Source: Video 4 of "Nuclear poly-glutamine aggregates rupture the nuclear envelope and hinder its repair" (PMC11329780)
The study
The authors express huntingtin exon 1 fragments with polyglutamine (polyQ) stretches of different lengths, targeted to the nucleus or not, in cultured cells, and test how they affect the nuclear envelope and the nuclear lamina beneath it.

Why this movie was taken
It follows the lamina together with nuclear polyQ aggregates in living cells. Human U2OS cells stably expressing RFP-NLS also express polyQ74-NLS (expanded, nuclear-targeted) and HaloTag-lamin A labelled with a far-red dye. RFP-NLS reports the nuclear barrier: it is concentrated in the nucleus when the barrier is intact and spreads to the cytoplasm if it is lost. Layout: top left, merge (polyQ74-NLS green, lamin A magenta); top right, lamin A; bottom left, polyQ74-NLS; bottom right, RFP-NLS. The three single channels are inverted grayscale (darker means more signal). Epifluorescence, one frame every 2 min; the printed clock (h:min) runs from 00:00 to 01:38. Scale bar 10 µm. An arrowhead added by the authors marks an event.

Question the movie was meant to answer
How is lamin A distributed relative to the nuclear polyQ aggregates, and does its distribution or the nuclear barrier change over time?

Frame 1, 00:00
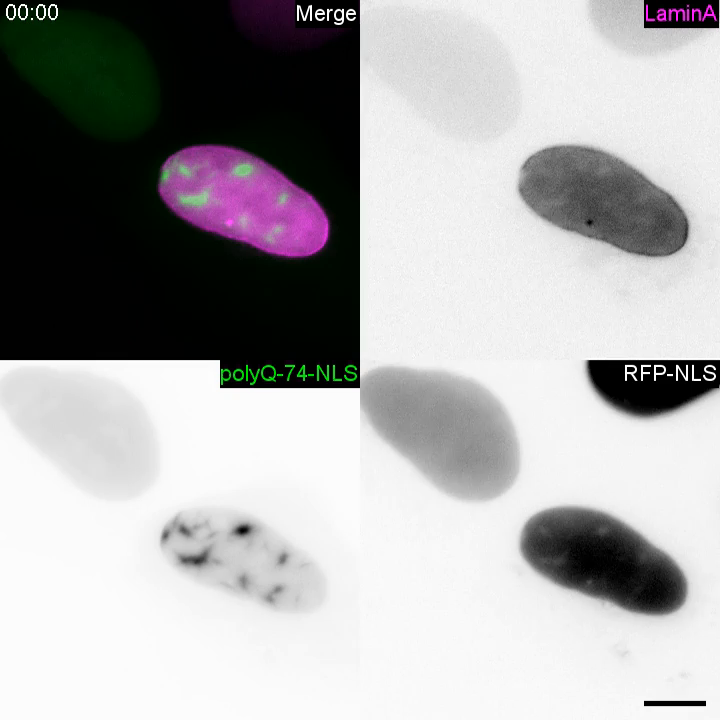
The nucleus of the central U2OS cell has already converted much of its polyQ74-NLS into aggregates, yet its envelope still works as a barrier. Normally two membranes separate nucleus from cytoplasm, nuclear pores import NLS-bearing proteins, and the lamina, a meshwork of A- and B-type lamin filaments, supports the inner membrane against mechanical load. Expanded polyglutamine stacks into amyloid-like fibrils, and the NLS makes this happen inside the nucleus, so the experiment asks whether the fibrils disturb the lamina and open the barrier.

Here polyQ74 forms several irregular, fibrous-looking clusters, the densest near one pole, where some reach the nuclear edge; a dimmer diffuse pool remains. Lamin A outlines the nucleus and fills its face, with one compact focus near the long lower edge. Its rim looks fainter at the aggregate-rich pole, possibly a local thinning, although epifluorescence cannot show whether fibrils touch the lamina. RFP-NLS is retained, with little in the cytoplasm, and small pale spots in it probably mark volume that dense aggregates exclude. The larger neighbouring nucleus holds only weak, diffuse polyQ74 and also retains RFP-NLS, showing that soluble protein at this low level coexists with an intact barrier.

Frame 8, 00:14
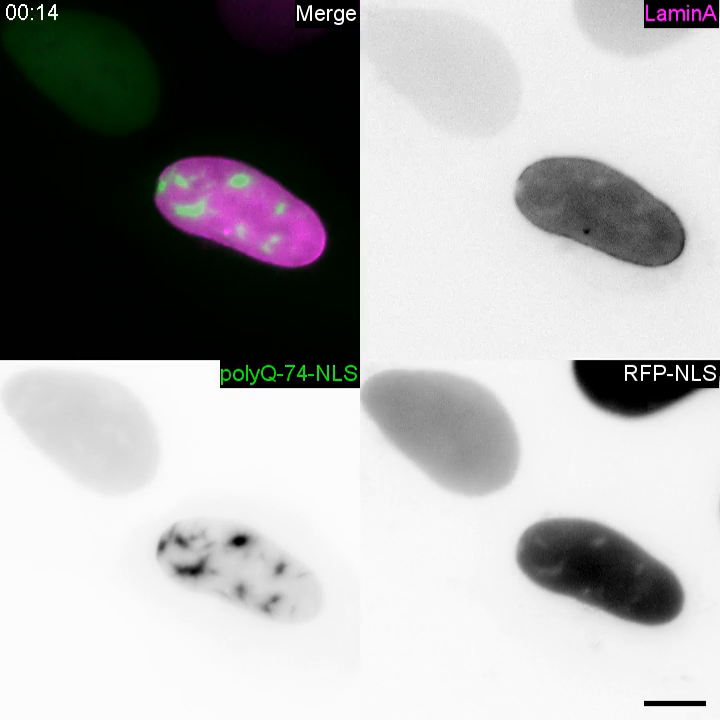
The aggregates probably keep growing slowly while the nuclear barrier holds. Over 14 min the largest polyQ74-NLS clusters, the crescent and the compact oval one, become slightly thicker but keep their arrangement as the nucleus drifts. Such stability suggests a solid, fibrillar material that recruits soluble polyQ74 rather than droplets that flow and fuse, although a small focus change could also alter their apparent size.

RFP-NLS now shows clearer pale areas that match these clusters, which supports the idea that dense aggregates exclude other nuclear proteins. Lamin A has faint pale patches at the same places. These could reflect exclusion of the nucleoplasmic lamin A pool or local thinning of the lamina above or below an aggregate; epifluorescence cannot separate the two. At the aggregate-rich pole, the weak stretch of lamin A rim persists beside the cluster at the edge, so it is not flicker. RFP-NLS stays nuclear, so this weak stretch has not caused a detectable leak.

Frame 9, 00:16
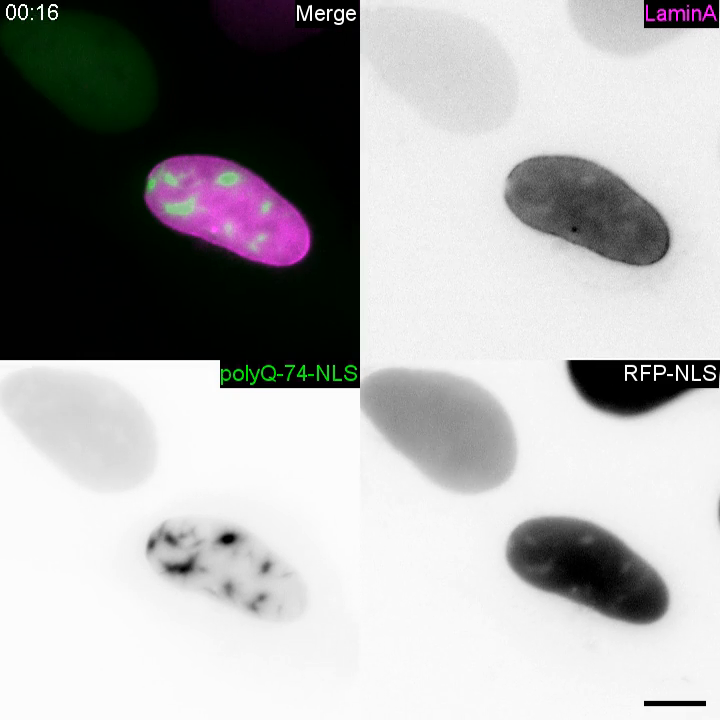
The cell is moving or pulling its nucleus, and the barrier withstands it. In 2 min the nucleus travels roughly 2 µm with its aggregate-rich pole leading, while the two neighbouring nuclei shift less, so stage drift alone cannot explain it. Actomyosin and microtubule motors acting through LINC complexes, which link the cytoskeleton to the lamina, probably supply the force. The trailing end advances slightly more than the leading end, which may mean mild compression or a small tilt.

The polyQ74-NLS clusters travel with the nucleus and keep their spacing, as does the lamin A focus near the long edge, so the aggregates behave as solid bodies held in place by chromatin, the envelope or both. The weak lamin A stretch stays beside the edge cluster at the leading pole, which ties it to that site on the nucleus. RFP-NLS remains nuclear with no bleb or cytoplasmic rise, so this movement has not visibly opened the weak site.

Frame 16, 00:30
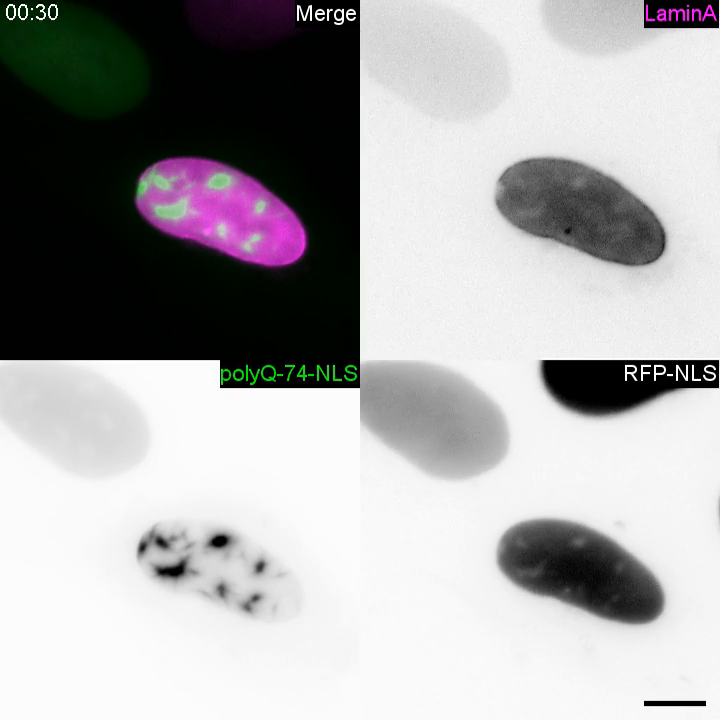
The soluble polyQ74 pool is probably being drawn into the existing aggregates. The diffuse polyQ74-NLS signal in the central nucleus fades, most clearly at the trailing pole, while the edge cluster and the other clusters become denser in the same arrangement. The diffuse signal in the weakly expressing neighbour does not fade and even rises slightly, so bleaching does not explain the loss, although focus may contribute. The summed polyQ74 signal of the central nucleus also rises a little, so newly made protein probably keeps entering. Sharper pale areas in RFP-NLS at the clusters fit denser packing.

Beside the edge cluster, the weak lamin A rim now looks like a more distinct pale notch. The lamina may be thinning further there, or a growing aggregate may be displacing lamin A; the change is small. Meanwhile, the nucleus lengthens by about 0.6 µm as its aggregate-rich pole advances more than its trailing pole, so the slight shortening at 00:16 was reversible. The neighbouring nuclei shift too, so some of the travel may be drift. RFP-NLS remains nuclear, so the membranes still hold at the notch.

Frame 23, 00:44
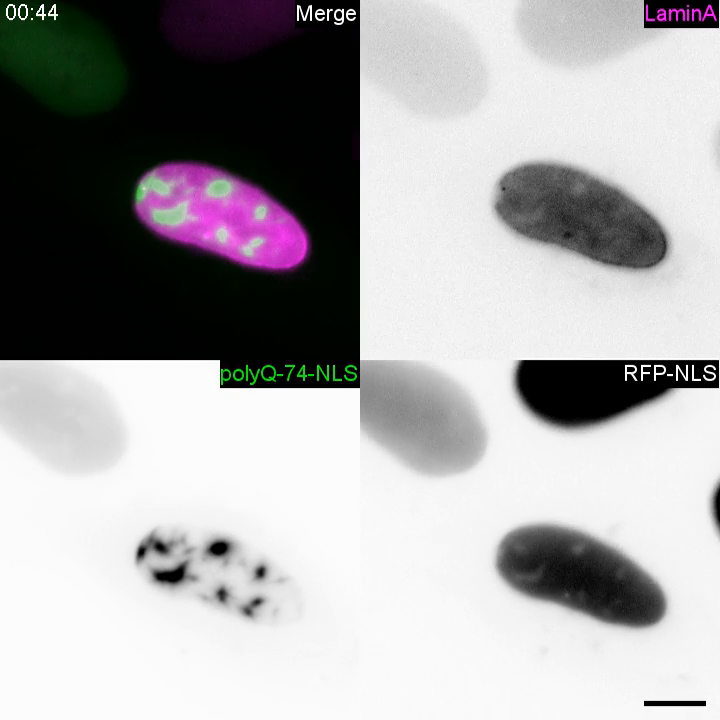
The lamina at the aggregate-rich pole may be remodelling locally: a new compact lamin A focus stands at the weak notch, overlapping the inner part of the polyQ74 edge cluster. The focus becomes visible at about 00:36, is strongest near 00:40 and persists to 00:44, so it is not flicker, while the rim around it stays faint. In other cells, a mobile pool of A-type lamins is recruited to envelope ruptures by BAF (PMC8909658), so a tiny or brief breach is possible. Alternatively, lamin filaments could have bunched where the meshwork gave way, or the envelope could have folded over the aggregate. The older focus near the long edge has coexisted with an intact barrier since the start, so a focus alone need not mark a breach. That older focus blurs mainly between 00:36 and 00:40, just as the new one brightens, so a tilt of the nucleus may have helped bring the new one into view.

RFP-NLS gives no sign of a leak: its nuclear level holds and the cytoplasm does not rise, so any breach was too small or too brief to detect. The polyQ74-NLS clusters keep their arrangement and continue to densify as the diffuse pool fades further, so aggregate growth has not stopped.

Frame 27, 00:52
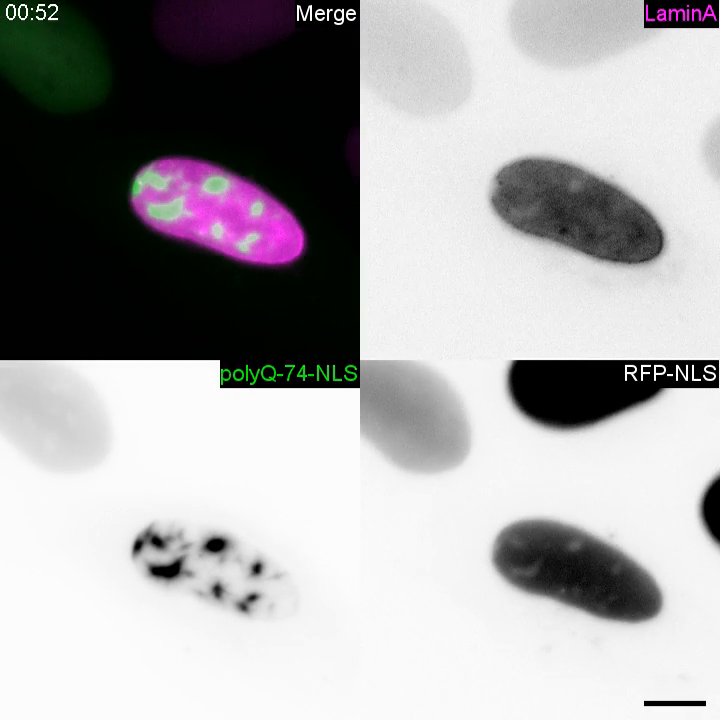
The altered lamina at the aggregate-rich pole persists without any detectable opening of the barrier. The new lamin A focus stays at the notch through 00:50, about 14 min after it became visible, so the lamin has probably been held there, bound to the envelope or bunched within it. It has faded since about 00:40, and by 00:52 it is clearly fainter and less compact while the surrounding rim remains weak. Lamin A could be dispersing, but the older focus near the long edge stays blurred, so a tilt of the nucleus or a focus shift is at least as likely.

The polyQ74-NLS clusters keep their shapes and spacing and still brighten slowly, with the edge cluster still at the notch, as expected of rigid aggregates that are adding protein. RFP-NLS stays nuclear without a clear cytoplasmic rise, so a persistent lamina defect and continued compartmentalization coexist here. The membranes probably span the weak site, although a leak sealed between frames or too small to measure cannot be excluded.

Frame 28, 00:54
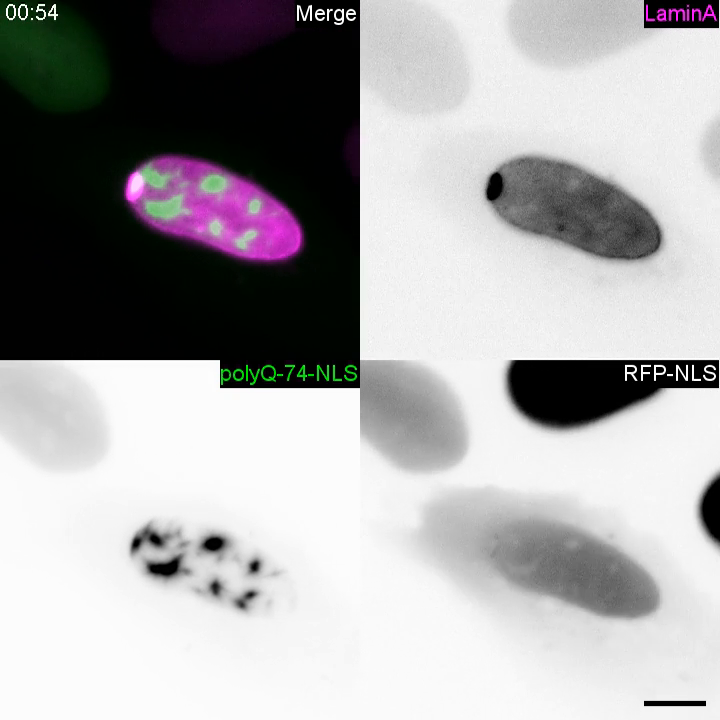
The nuclear envelope has ruptured, and lamin A has piled up at the aggregate-rich pole. Within 2 min RFP-NLS in the central nucleus drops by about a third and floods its cytoplasm, most strongly beyond that pole, while the neighbouring nuclei keep theirs. Both membranes must have opened, letting RFP-NLS diffuse out faster than import could return it. The remaining diffuse polyQ74-NLS also falls in one step at the trailing pole while the cytoplasmic polyQ74 signal rises slightly, so soluble polyQ74 leaks out too.

Lamin A forms a dense oval plaque, about 5 µm long, over the former notch and overlapping the polyQ74 edge cluster. This places the breach there, where the lamina was already weak. BAF probably bound chromatin exposed to the cytosol and captured mobile nucleoplasmic lamin A, as at ruptures in other cells (PMC8909658); the paler nuclear interior and faint cytoplasmic lamin A haze fit recruitment plus leakage from that pool. Rapid build-up can depend on high expression of tagged lamin A (PMC11645434), so the plaque may exaggerate the endogenous response. It still looks like a response to rupture, whereas the weak rim preceded it.

The polyQ74 clusters remain in place, as expected of solid aggregates. Fibrils may have weakened the lamina mechanically, but the frames show only colocation and order, not cause.

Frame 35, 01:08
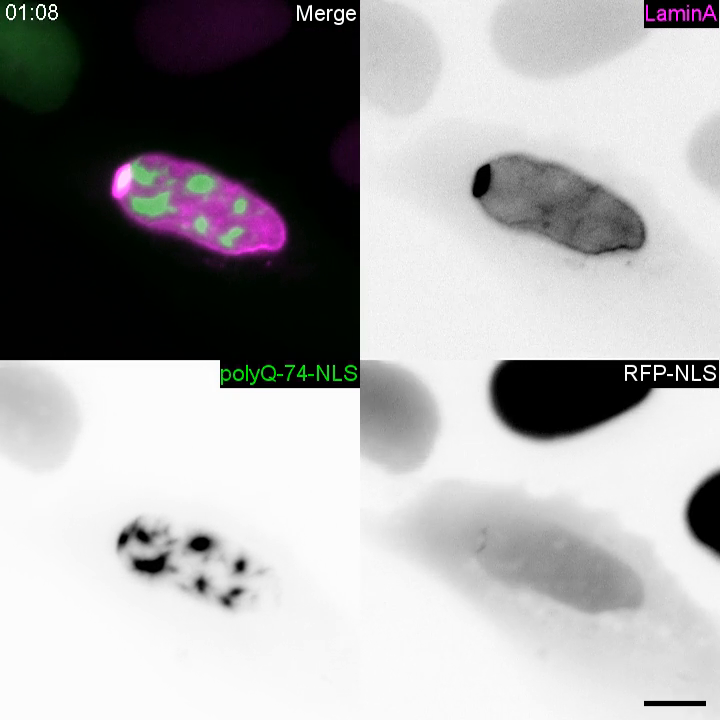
The nuclear barrier has not recovered 14 min after rupture. The central nucleus loses more RFP-NLS, mostly by about 00:58 and then slowly, while its cytoplasm fills more evenly and the neighbours stay bright. In other cells, ESCRT-III and BAF-recruited membranes reseal breaks within minutes to hours (PMC9512039) and import then refills the nucleus; here no refilling is visible, so the hole probably stays open or import cannot outpace the leak. The slight remaining nuclear excess could reflect RFP-NLS binding or cell thickness.

The lamin A plaque persists and lengthens from about 4.7 to 5.6 µm along the aggregate-rich pole, so lamin A gathers there without restoring the barrier. Lamin A inside the nucleus pales further as the cytoplasmic haze rises, consistent with capture plus leakage. By about 01:00 a small lamin A spot is visible in the cytoplasm just outside the opposite pole. The rim also buckles near that pole, suggesting that the nucleus has lost internal pressure and its envelope has gone slack, although cytoskeletal forces could contribute. Fine RFP-NLS streaks, present since 00:54, lie within the plaque beside the edge cluster; perhaps protein is trapped at the breach. The polyQ74 aggregates keep their arrangement, so they do not escape through it.

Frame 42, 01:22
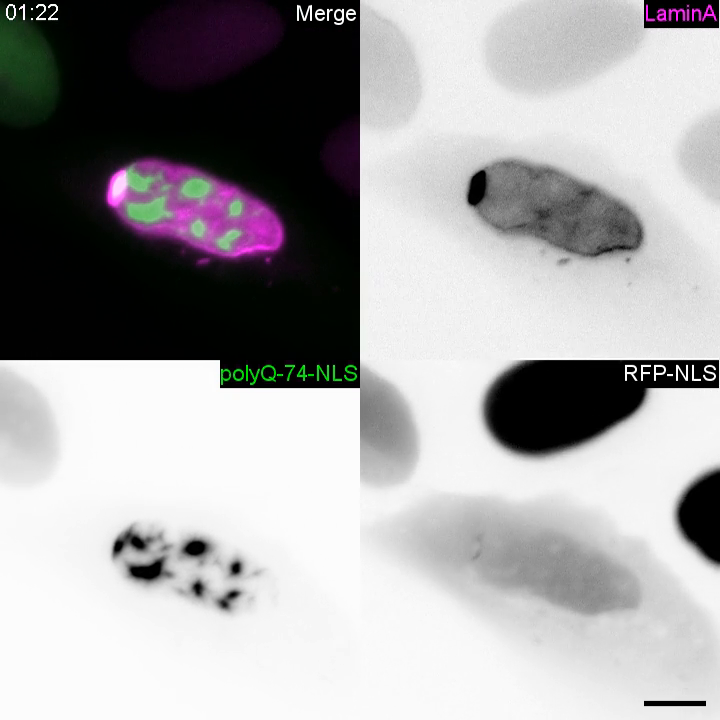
The nuclear barrier still has not recovered 28 min after rupture. RFP-NLS does not refill the central nucleus, and its small nuclear excess stays about the same or fades slightly while the neighbours remain bright. The cell still reshapes its margin, so general collapse of the cell is an unlikely reason for the failed recovery; a persistent opening or leak that outpaces import fits better.

The lamin A plaque keeps its place and nearly its size, so its spread has largely plateaued and the lamin is probably held stably at the breach. Outside the nucleus, the spot near the opposite pole persists, and more lamin A spots along the same long edge, barely visible at 01:08, become distinct by about 01:18. They may be escaped lamin A assembling in the cytosol, shed lamina or dye-tagged protein in lysosomes; they have no obvious polyQ74 counterpart. A faint, blurred lamin A haze already lay in this region before rupture, so some may be older structures that gained signal or came into focus. The lamina stays buckled near the opposite pole and now also shows creases along both long sides, consistent with a slack envelope. The polyQ74 aggregates hold their arrangement, remaining solid and confined despite the open barrier.

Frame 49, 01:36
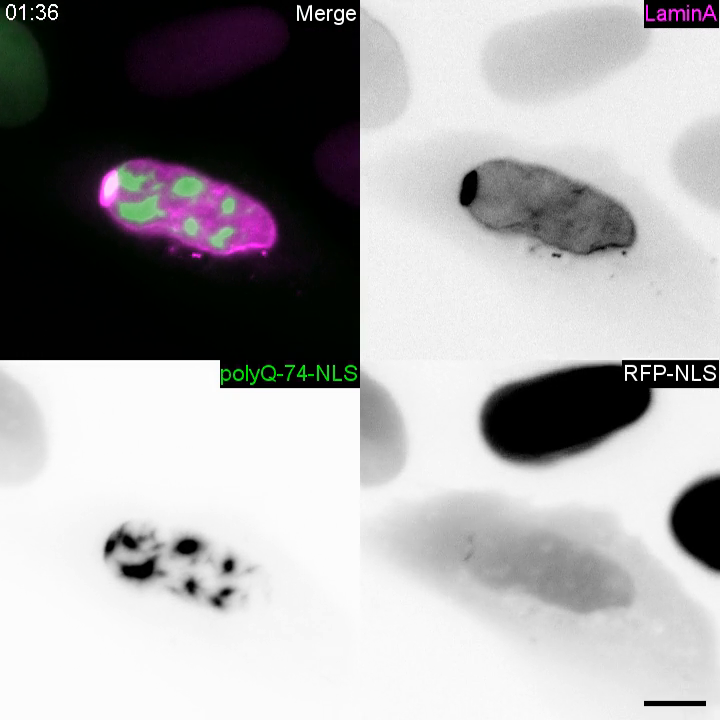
The ruptured nucleus has settled into a stable, leaky state: 42 min after the break, RFP-NLS still does not refill it. The small nuclear excess and the cytoplasmic level barely change while the neighbours stay bright, so leak and any remaining import are probably near balance, although RFP-NLS binding or cell thickness could also account for the excess. The lamin A plaque keeps its size and travels with the aggregate-rich pole, so the lamin is held there without a visible return of the barrier; its signal is too saturated to show whether density changes. The nucleus shifts by just over 1 µm, but the neighbours move by different amounts and not all the same way, so drift alone does not explain it.

Outside the same long edge, the lamin A spots become more compact and distinct, with a few more close to the nucleus. Gradual clustering of escaped or shed lamin A, or lysosomal collection of tagged protein, would both fit. The polyQ74 aggregates keep their arrangement, still exclude RFP-NLS and brighten slightly, so they remain dense solids that can probably still gain protein with the barrier open.

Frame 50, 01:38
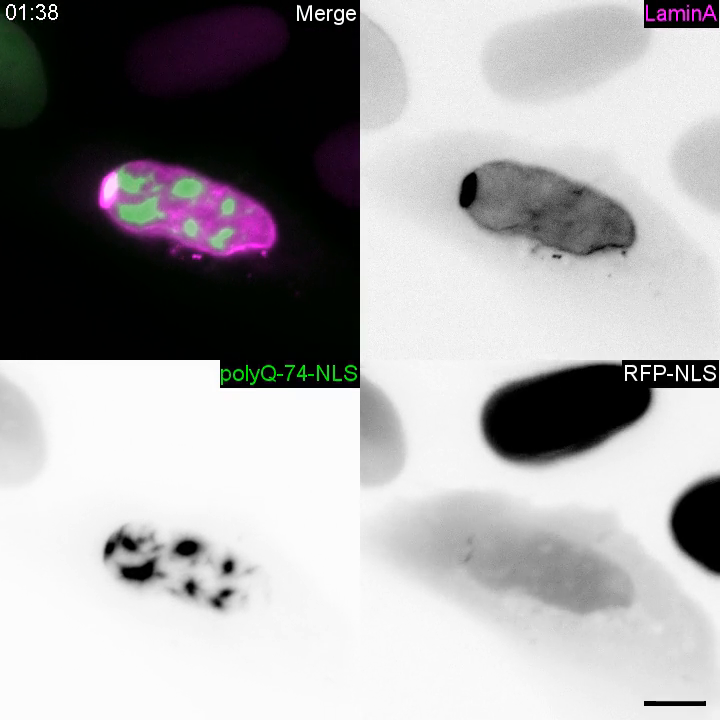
The ruptured nucleus does not visibly change in these last 2 min, so the leaky state holds to the end of the movie, 44 min after the break. RFP-NLS stays spread through the cell with only a slight nuclear excess, while the neighbours keep theirs, so the barrier loss is specific to this nucleus; the neighbours did not rupture and cannot show how fast refilling should be. The lamin A plaque remains fixed at the aggregate-rich pole and the polyQ74 aggregates keep their arrangement, so gathered lamin A and lasting barrier loss coexist.

Across the movie, the order is a weak lamina beside an edge aggregate, a small lamin A focus there, then rupture and the plaque. That fits aggregates locally weakening the lamina, but one cell cannot prove cause, and RFP-NLS cannot distinguish an unsealed hole from a resealed envelope with failed import.

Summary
The lamina supports the nuclear membranes while nuclear pores keep RFP-NLS concentrated inside. In this U2OS nucleus, polyQ74-NLS had already formed fibrous aggregates at 00:00, one of them at the nuclear edge beside a weak stretch of lamin A. The aggregates then grew denser while the diffuse polyQ74 faded, consistent with recruitment of soluble protein; a weakly expressing neighbour did not fade. The weak stretch had become a notch by 00:30, and a small lamin A focus was visible over the edge aggregate from about 00:36.

Between 00:52 and 00:54 the envelope ruptured: RFP-NLS flooded the cytoplasm, some soluble polyQ74 leaked too, and lamin A built a dense plaque over the former notch. BAF bound to exposed chromatin probably captured mobile lamin A, as at ruptures in other cells (PMC8909658). The lamina then buckled elsewhere, suggesting a slack envelope. RFP-NLS did not refill the nucleus by 01:38, although the plaque persisted. The aggregates kept their arrangement throughout, behaving as solids anchored within the nucleus.

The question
The movie answers partly. It clearly shows that both lamin A distribution and the barrier change. Lamin A is weak beside the edge aggregate from 00:00, notched at 00:30, and gathered into a plaque there from 00:54. Aggregates deeper in the nucleus coincide only with faint pale patches, probably from excluded lamin A. RFP-NLS is nuclear through 00:52, cytoplasmic at 00:54, and still spread at 01:22 and 01:38, while neighbouring nuclei retain theirs.

The order suggests that the edge aggregate weakened the lamina before rupture. Cause remains unproven: this is one cell, epifluorescence cannot show contact, and no matched nucleus without aggregates is followed.

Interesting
1. The lamina may have failed in steps. A lamin A focus preceded rupture by about 18 min, but it brightened as the rest of the lamina blurred, so a tilt may have helped reveal it. RFP-NLS gives no evidence of small earlier leaks: by 00:52 the central nucleus had dimmed by about 5%, as had the weakly expressing neighbour, which fits bleaching, and the cytoplasm had not risen (low confidence in stepwise failure). Fast confocal imaging with BAF or cGAS reporters would test this; in another cell of this study (Video 3), cGAS gathers around an edge aggregate at rupture.

2. Lamin A accumulation did not restore the barrier within 44 min. Other polyQ74 nuclei in this study differ: one regained RFP-NLS about 10 min after rupture (Video 1), another not for over 2 h (Video 2). Repair may be physically blocked by fibrils, or the membrane may have resealed while import failed (high confidence in the lack of refilling, low in its cause). Imaging CHMP4B, photobleaching nuclear RFP-NLS and correlative electron microscopy could separate these.

3. Lamin A spots gather outside the nucleus, the first by about 01:00 and more by 01:18, without obvious polyQ74. They could be assembled escaped lamin, shed lamina or lysosomal tagged protein, and some may have been present as faint haze before rupture (moderate confidence that they are real, low in their identity). Co-imaging lysosome, autophagy and membrane markers, with staining for endogenous lamin A, would help.

